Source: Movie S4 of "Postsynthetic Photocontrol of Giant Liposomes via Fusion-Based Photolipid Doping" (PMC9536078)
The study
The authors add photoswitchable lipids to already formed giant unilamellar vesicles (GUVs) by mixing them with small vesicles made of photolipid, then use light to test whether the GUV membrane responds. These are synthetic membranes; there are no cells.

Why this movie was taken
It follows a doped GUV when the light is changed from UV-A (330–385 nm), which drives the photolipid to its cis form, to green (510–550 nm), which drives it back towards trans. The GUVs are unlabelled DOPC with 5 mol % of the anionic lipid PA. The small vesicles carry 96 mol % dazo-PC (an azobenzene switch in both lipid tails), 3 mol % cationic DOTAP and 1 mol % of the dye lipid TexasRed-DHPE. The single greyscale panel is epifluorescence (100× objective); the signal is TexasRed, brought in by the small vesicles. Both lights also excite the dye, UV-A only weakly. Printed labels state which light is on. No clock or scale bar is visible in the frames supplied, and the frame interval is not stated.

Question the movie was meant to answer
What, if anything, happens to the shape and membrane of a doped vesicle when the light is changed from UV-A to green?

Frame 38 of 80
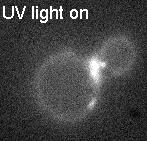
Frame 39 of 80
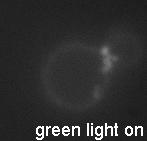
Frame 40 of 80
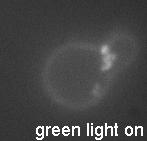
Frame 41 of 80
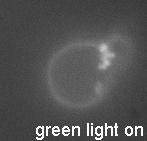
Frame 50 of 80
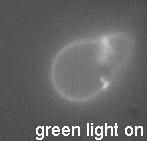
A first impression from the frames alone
The change from budded to single body implies an apparent membrane-area loss of roughly a tenth or more, too much for curvature relaxation alone. Frames: before the switch the two outlines are near-circular, with a diameter ratio of very roughly 1.6:1; the last frame shows one ovoid with an aspect ratio of very roughly 1.5. Inference: two near-spheres of that ratio carry about 20% more area than one sphere of the same total volume. If area and volume were both kept and only spontaneous curvature or neck energy changed, the merged body should be a much longer prolate, with an aspect ratio of about 3. A 1.5 prolate needs only a few per cent excess, and rough axisymmetric volumes before and after are similar. The merger therefore seems to need real area loss of about 10-15%, or storage of membrane out of sight. That is large for a DOPC vesicle doped after formation, so it would imply a high delivered dazo-PC fraction, area hidden in the dye-rich clumps, a volume change, or a body that is longer along the optical axis than it looks. This separates area-driven from curvature-driven bud retraction, which the notes left open.

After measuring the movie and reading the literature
Visible membrane area falls when a bud returns
In the one artificial vesicle filmed, the bud pulled back under green light and the outline then needed about a tenth less membrane for the same enclosed volume, so relaxed curvature alone is unlikely to explain it, but one flat image cannot tell shrinkage from membrane hidden in bright clumps or tubes.

Two touching spheres need more membrane than one rounded body of the same volume. The first reader argued that the bud's return under green light therefore implies loss of a tenth or more of the membrane. This is one event in one vesicle, and no image stack exists, so depth and hidden membrane cannot be tested.

Within that limit the geometry mostly holds. Through the UV-A frames measured, and in the first green frame, the vesicle is two near-circular bodies with reduced volume 0.77-0.79; from frames 43 to 66 it is one ovoid at 0.92-0.93. At fixed volume this is a loss of about 10%, with a range of 6.5 to 13.6% when outlines are jittered. So a loss is seen, but 10-15% is too high a range. The last frames cannot be used because the tip leaves the image. Automatic masks, confused by glare at the neck, point the same way but give about half the loss.

Curvature alone fits poorly. With area and volume kept, the body should be about 45 px wide and three times as long; it is 54-59 px wide. Hidden depth would need about a fifth more volume. In S2, apparently the same vesicle without a bud, reduced volume falls under UV-A and returns under green, in 2 of 2 switches, by an amount equal to 9-11% in area. This also argues against one-way leakage. Yet direct area in S2 is inconsistent: it fell 12% in the first UV-A frames, with a volume drop too large to believe, and rose about 5% later. The argument rests on reduced volume, not absolute area.

The cause is inferred. Shrinkage of the photolipid is the simplest answer and roughly fits the reported 20% uptake. Clumps across the neck and a thin tube in S2 leave storage out of sight as a serious rival. No undoped control under this light switch and no second vesicle was available.

The paper reports reversal without area and stresses softening; Figs. 1 and 3 and supplement pages 15 and 17 do not plot area on retraction. Its 'spherical contour' describes S2 better than S4, which keeps about 5% excess.

The principle is published. Georgiev and colleagues showed light-driven budding and readsorption at constant volume and excluded a curvature-only route. Aleksanyan and colleagues measured reversible, dose-dependent area change and warned against reading area from projections. What is left is a rough number for one dazo-PC vesicle: a new case of a known kind.

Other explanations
1) Curvature or neck-energy relaxation alone, area and volume fixed. Predicts about 45 px width and aspect ratio near 3; measured 54-59 px. About 0.07 alone; likely as a contributor.
2) Membrane moved out of sight into clumps, thin tubes or unresolved undulations. For: clumps lie across the neck in S4, a tube hangs from the clump in S2 under both lights, and the supplement shows pearling and clumps on other dazo-PC GUVs. Against: fast and reversible in S2. Not tested. About 0.18 as the main cause.
3) Body deeper along the optical axis, or volume gain. Equal area needs +17 to +22% volume for lengths up to 100 px, about +11% for a clipped 110 px body; measured volume does not rise, and such inflow within about five frames is unlikely (inference). Photolipid pores are described in the paper, so leakage is possible, but it would lower, not raise, v. About 0.05.
4) Tracing, focus or exposure artefact making the whole effect. Jitter gives a 95% range that excludes zero, yet the two states were measured by different methods (two-circle fit, hand-guided outline) and the mask method gives about half. About 0.05.

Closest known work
NEAREST, opened at passages: PMC6096984 (Georgiev 2018). Light-made buds are readsorbed at another wavelength; volume is constant within error, area changes about 4-5%, and a curvature-only pathway is excluded. Same logic and reversal. Differs: water-soluble F-azo, smaller area change, retraction over about 2 min.
Opened at passages: PMC10625111 (Aleksanyan 2023). azo-PC in POPC GUVs, dose-dependent area change up to 20-30%, equal growth and shrinkage at 10 and 25 mol%, exogenous doping with reversible tubes; warns that projections cannot give area without the true shape. Differs: one-switch lipid, electrodeformation.
Source, opened: PMC9536078, no area measured.
Abstract only: PMC11187966 (UV-made area stored in nanotubes) and PMC10290115 (azobenzene control of cell membrane area).
LEFT AS NEW: only a rough figure, about 10%, for one dazo-PC GUV doped by fusion.

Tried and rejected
Unguided polar ridge tracing cut inside the clumps, missed the bud side and failed on some S2 frames. Threshold masks filled the neck glare; they point the same way but give about half the loss from frame 39, reported as evidence against the exact size. Clipped frames 70-80 not used. Tilt, hidden depth and volume gain tested by calculation only. First jitter run returned nothing; repeated successfully. Direct area and volume comparison across S2 proved unreliable.

